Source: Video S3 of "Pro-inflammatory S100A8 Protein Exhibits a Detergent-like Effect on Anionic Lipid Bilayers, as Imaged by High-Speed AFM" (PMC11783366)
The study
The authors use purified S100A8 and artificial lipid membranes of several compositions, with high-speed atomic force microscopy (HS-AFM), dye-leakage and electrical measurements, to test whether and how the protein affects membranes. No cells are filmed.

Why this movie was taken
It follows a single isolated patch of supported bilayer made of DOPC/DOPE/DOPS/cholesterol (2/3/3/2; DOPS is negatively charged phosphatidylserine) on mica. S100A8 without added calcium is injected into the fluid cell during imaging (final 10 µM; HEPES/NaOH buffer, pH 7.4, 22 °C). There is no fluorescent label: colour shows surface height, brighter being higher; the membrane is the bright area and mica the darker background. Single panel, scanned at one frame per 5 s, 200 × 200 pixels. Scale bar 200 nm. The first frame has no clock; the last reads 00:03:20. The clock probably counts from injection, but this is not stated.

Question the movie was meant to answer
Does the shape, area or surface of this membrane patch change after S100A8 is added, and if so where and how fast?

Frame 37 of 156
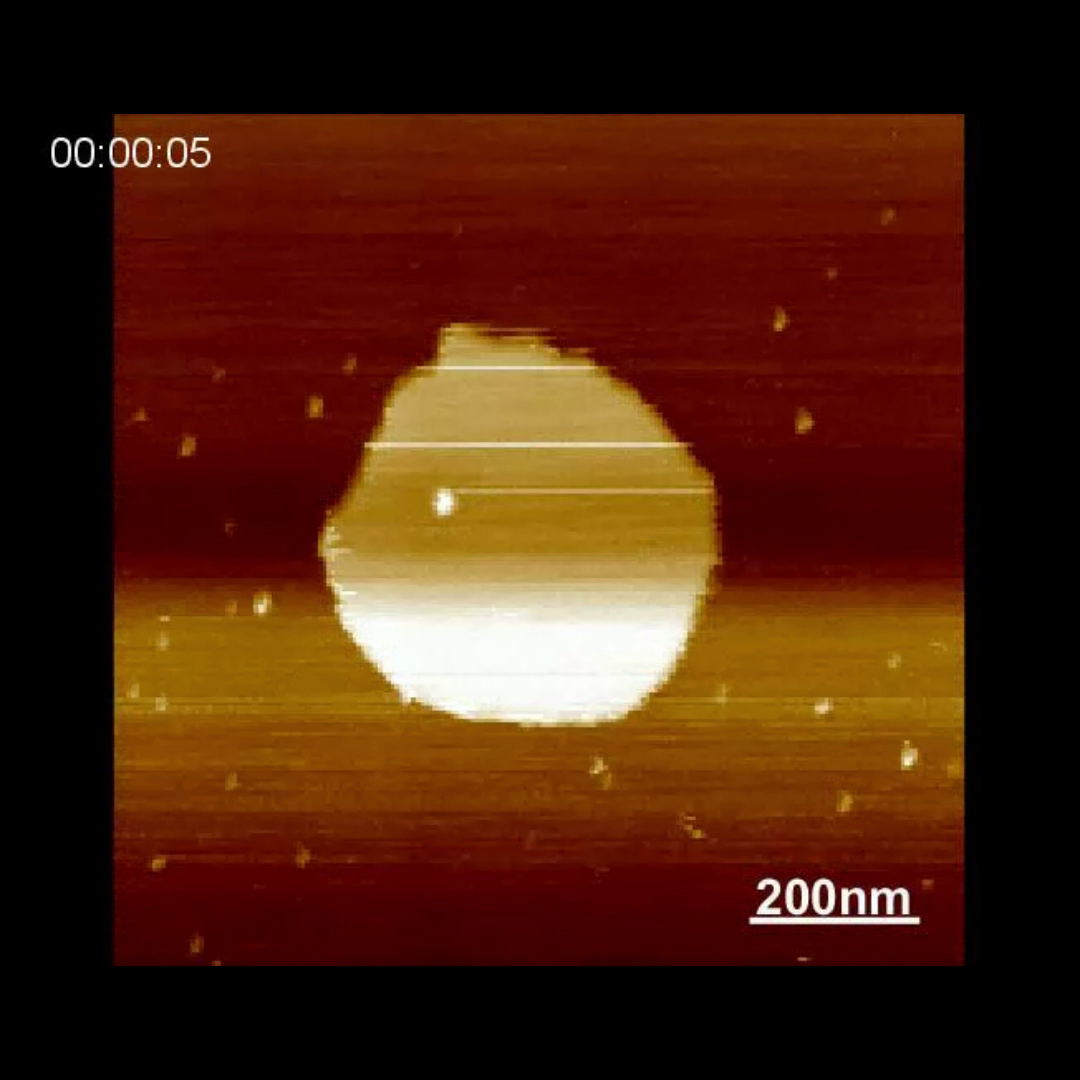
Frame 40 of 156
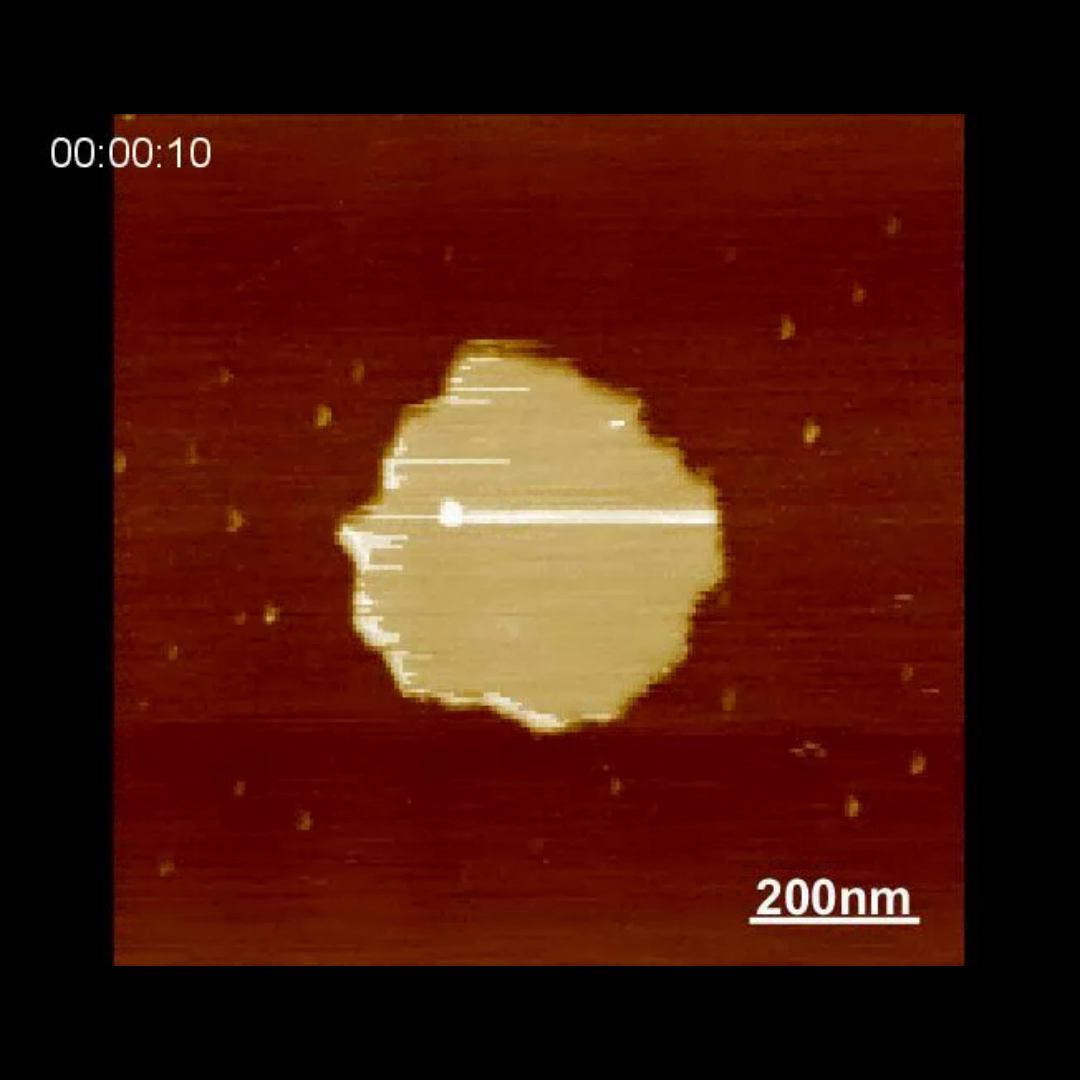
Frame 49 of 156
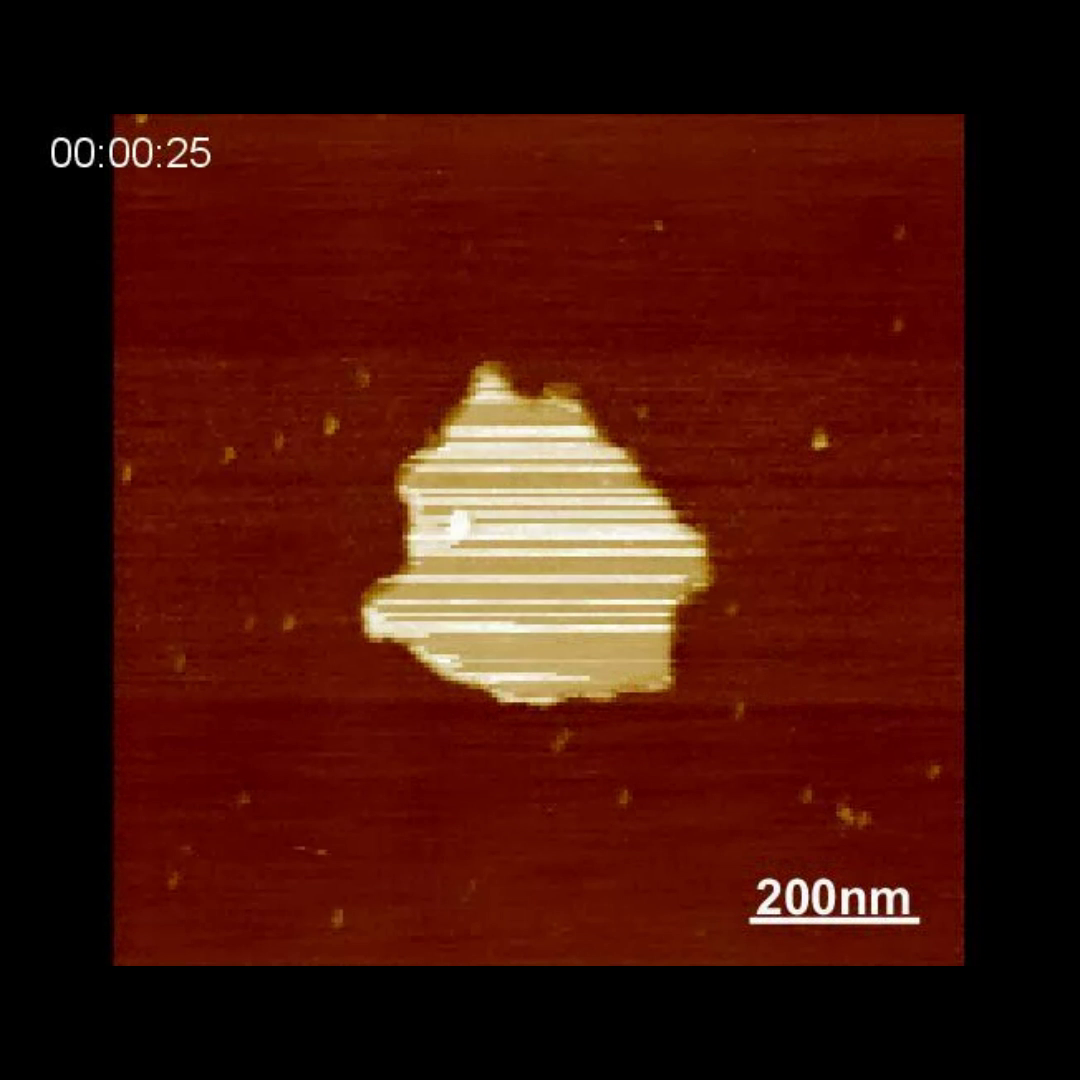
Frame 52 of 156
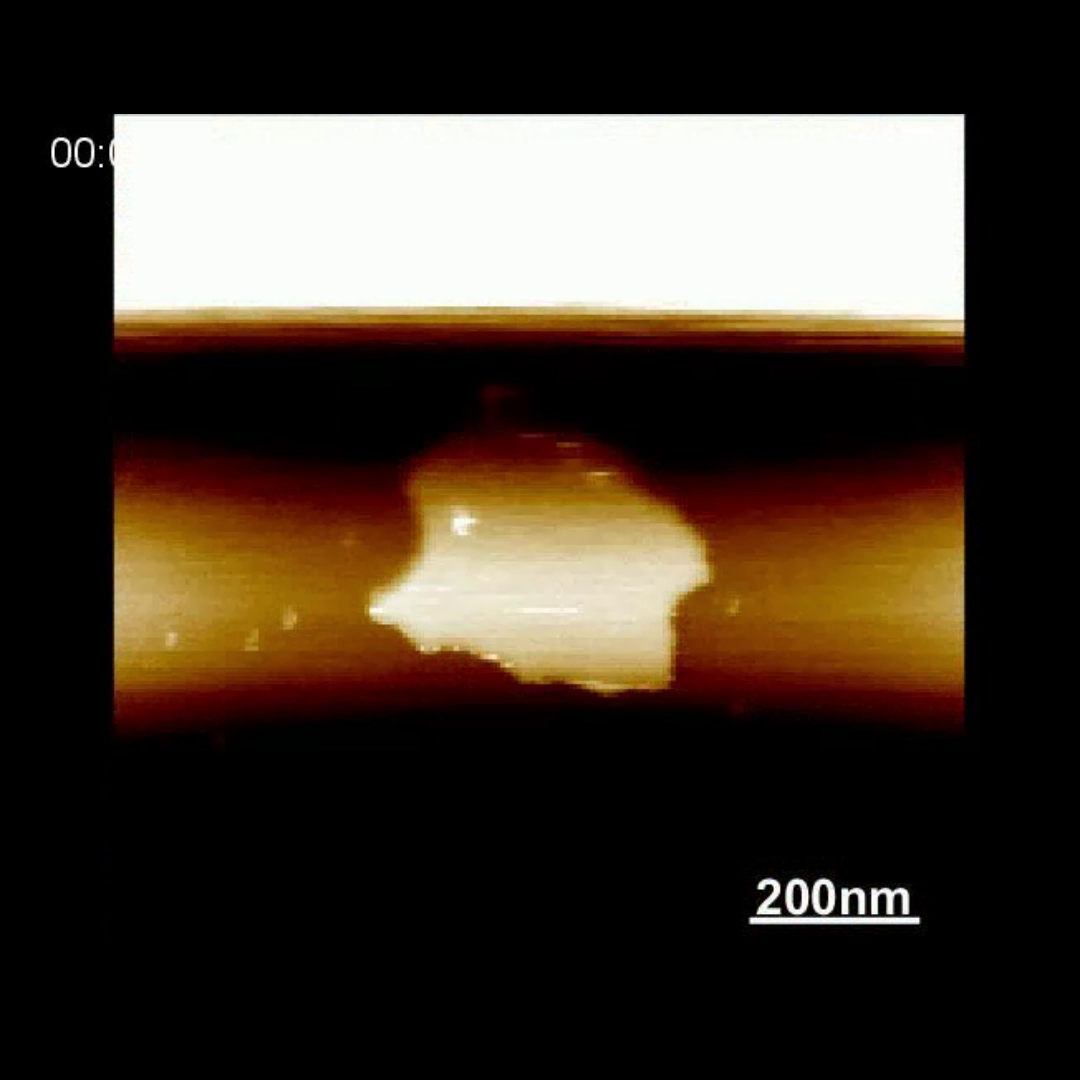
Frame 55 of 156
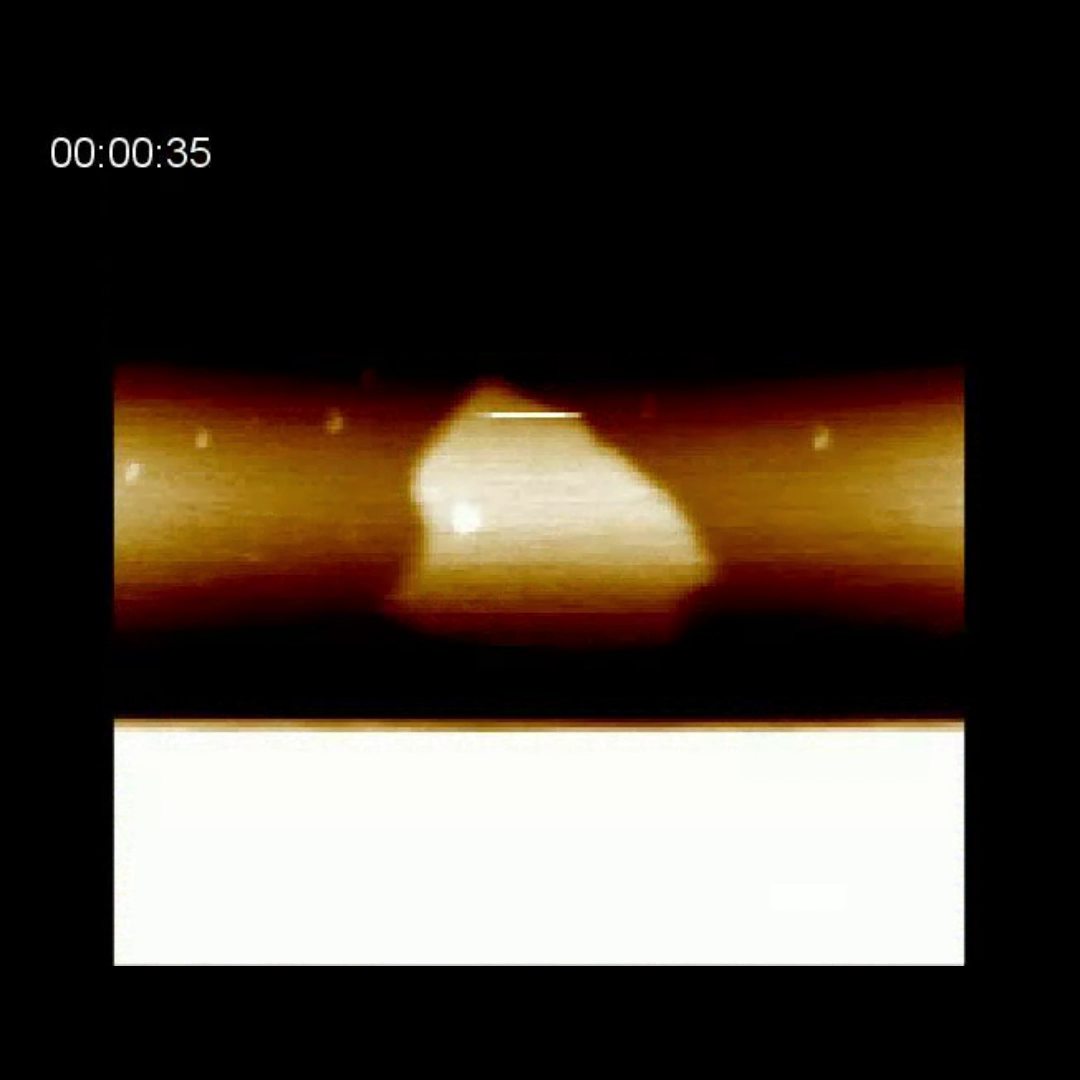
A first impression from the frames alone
Near-complete bilayer loss by edge retreat, with no resolved interior hole. The phosphatidylserine-containing patch is intact at 0:05 and reduced to small islands by 2:15. Every resolved loss advances from the outer rim, and no separate hole opens in the readable interior. After a faster start, my notes put mean edge retreat near 1 nm/s until about 2:00, so the loss scales with exposed rim more than with area. Removal limited by reaction at strained rim lipids would do this, as expected for detergent-like extraction; classic pore formation would not. Assuming roughly 0.6 nm2 per lipid and two leaflets, 1 nm/s is about 3 lipids per nm of rim per second, with little left on mica. Membrane dissolution would be a striking activity for a calcium-free inflammatory protein. The role of S100A8 is inferred: injection time is not stated and the tip may contribute.

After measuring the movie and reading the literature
Membrane patch erodes inward from its rim
In one filmed patch, membrane was eaten away from its edge within about two minutes of S100A8 injection with no visible holes, as the authors already report; the loss followed edge length better than area, but the same membrane in another movie lost its edges 30 to 50 times more slowly, and whether protein, tip or injection drove it is untested.

What cannot be tested comes first: the movies contain no buffer-only injection, no dose series and no second isolated patch of this lipid. Cause and mechanism are inferred from one patch.

The observation itself is right. The phosphatidylserine-containing patch is stable at about 177,000 nm2 before injection, then shrinks to 3,400 nm2 at 2:15, a 98% loss. All resolved loss enters from the rim. Test holes of 8 nm radius or more were found 140 times of 140 and no real one was seen; shallow pits like those reported in Video S4 would often be missed.

The kinetic idea holds in part. Loss per measured rim is 2.0 nm/s in the first 25 s, a steady 1.1-1.2 nm/s to two minutes, then 0.7. A shrinking disc with constant edge speed fits better than exponential or linear loss, and a free fit gives an exponent of 0.54. In Video S2, two patches 13-fold different in area first retreat at about the same speed, although later the small one is 35-45% faster.

The mechanism is less secure. In Video S4 the same lipid and nominal dose give only 0.02-0.04 nm/s, so exposed rim does not set the rate by itself. Within S3 the retreat is patchy and carves a notch. Lack of holes says little about pores: from the defect frequency in S4, this small and short-lived patch should show far less than one (inference).

Two control problems matter. Edge width in S3 falls from about 33 to 13 nm across the injection: tip or force changed together with the protein, and part of the first area drop is lost tip broadening. Bright scan lines do not consistently predict loss and both sides lose equally, which argues against simple dragging but not against all force effects. Second, both S2 patches already shrink before the clock starts: the large one at two-thirds of its later speed, the small one no slower than later. S2 erosion is not cleanly due to S100A8.

Residue is not nil: particles are about three times denser in the old footprint than outside.

The paper reports the central result, edge-first, detergent-like, non-exponential dissolution, plots the area in Figure 5F, and discusses the S3/S4 difference. Edge-first erosion is also printed for Pep-1 and perimeter removal for alamethicin. New here are only the rim-versus-area test, the per-rim mismatch and the control caveats. The deciding test is buffer, then protein, on patches and defects in one field at fixed force.

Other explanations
1) Tip-assisted erosion (sole cause about 15%, contributor about 40%). For: edge width falls from 31-36 to 12-17 nm across the injection, so tip or force changed and the pre-injection scans are not a matched control; two-level bright streaks appear only over the patch; S2 edges retreat before injection (clock checked by eye). Against: rows with more streaks do not lose more (rho -0.16 overall, -0.08 early; within single scans from -0.74 to +0.39, so inconsistent); left and right edges lose equally (12.2 and 11.4 nm per scan); S1 and S4 are scanned 12 min with little loss. S4 has half the line density, so it is not a matched control. General force effects remain open.
2) Dilution or fluid disturbance by injection, or spontaneous instability (about 15%). For: S2 before injection. Against: the paper reports DOPS-dependent, calcium-blocked leakage and impedance effects (text), in other assays.
3) Through-pores that coalesce (about 3% above 8 nm radius; smaller or shallow defects unresolved). Against: no resolved hole.
4) Folding, rolling or contraction instead of loss (about 5%). For: the remnant gets brighter (high-state fraction 0.05 to about 0.7). Against: high and low alternate line by line, suggesting tip bistability, and the remnant itself nearly vanishes.
5) Apparent shrinkage by tip sharpening: may explain up to about 10 nm of rim (about 15,000 nm2) of the first drop, not the later loss.

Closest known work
Nearest: PMC11783366 (source; opened): same patch, edge dissolution, detergent-like reading, area curve. Left as new: only the rim-normalised analysis and the control caveats.
PMC12735085 (opened by passages): Pep-1 erodes POPC bilayer patches from their boundaries, called detergent-like; it cites PG-1 on DMPC patches for similar edge destabilisation. Differs: a peptide, dose comparison, fragments and pits; POPS patches form rims, holes and aggregates.
PMC8465339 (opened by passages): alamethicin removes lipid at patch perimeters on mica over hours, leaving particles; a possible scanning-tip contribution is raised.
Search results only, not opened: PMC8775805 (Triton X-100 and alternatives on supported bilayers), PMC7496922 (HS-AFM tip effects on DNA origami), PMC7725780 (HS-AFM of daptomycin). Searches for rim-proportional loss kinetics gave no direct match in openly licensed titles and abstracts, which is not proof of absence.

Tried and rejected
Segmenting scans with drifting feedback (frames 28, 31, 34, 52, 55, 76) gave false areas; excluded. Drift script failed, replaced by FFT correlation. Automatic clock test failed; S2 clock read by eye. Streak-linked loss: no consistent relation. Left-right asymmetry: none. Uniform-velocity erosion of the contour: overlap with the true shape only 0.69-0.87, so rejected as a full description. Whole-field S4 areas after frame 290 not used for a rate because the view shifted; an enclosed defect was used. The first S2 pre-injection estimate pooled repeated frames and was redone on nine unique scans; its small patch lies near the frame edge, so that pre-injection value is uncertain. No further test with the available movies can supply the missing buffer, dose or force controls.

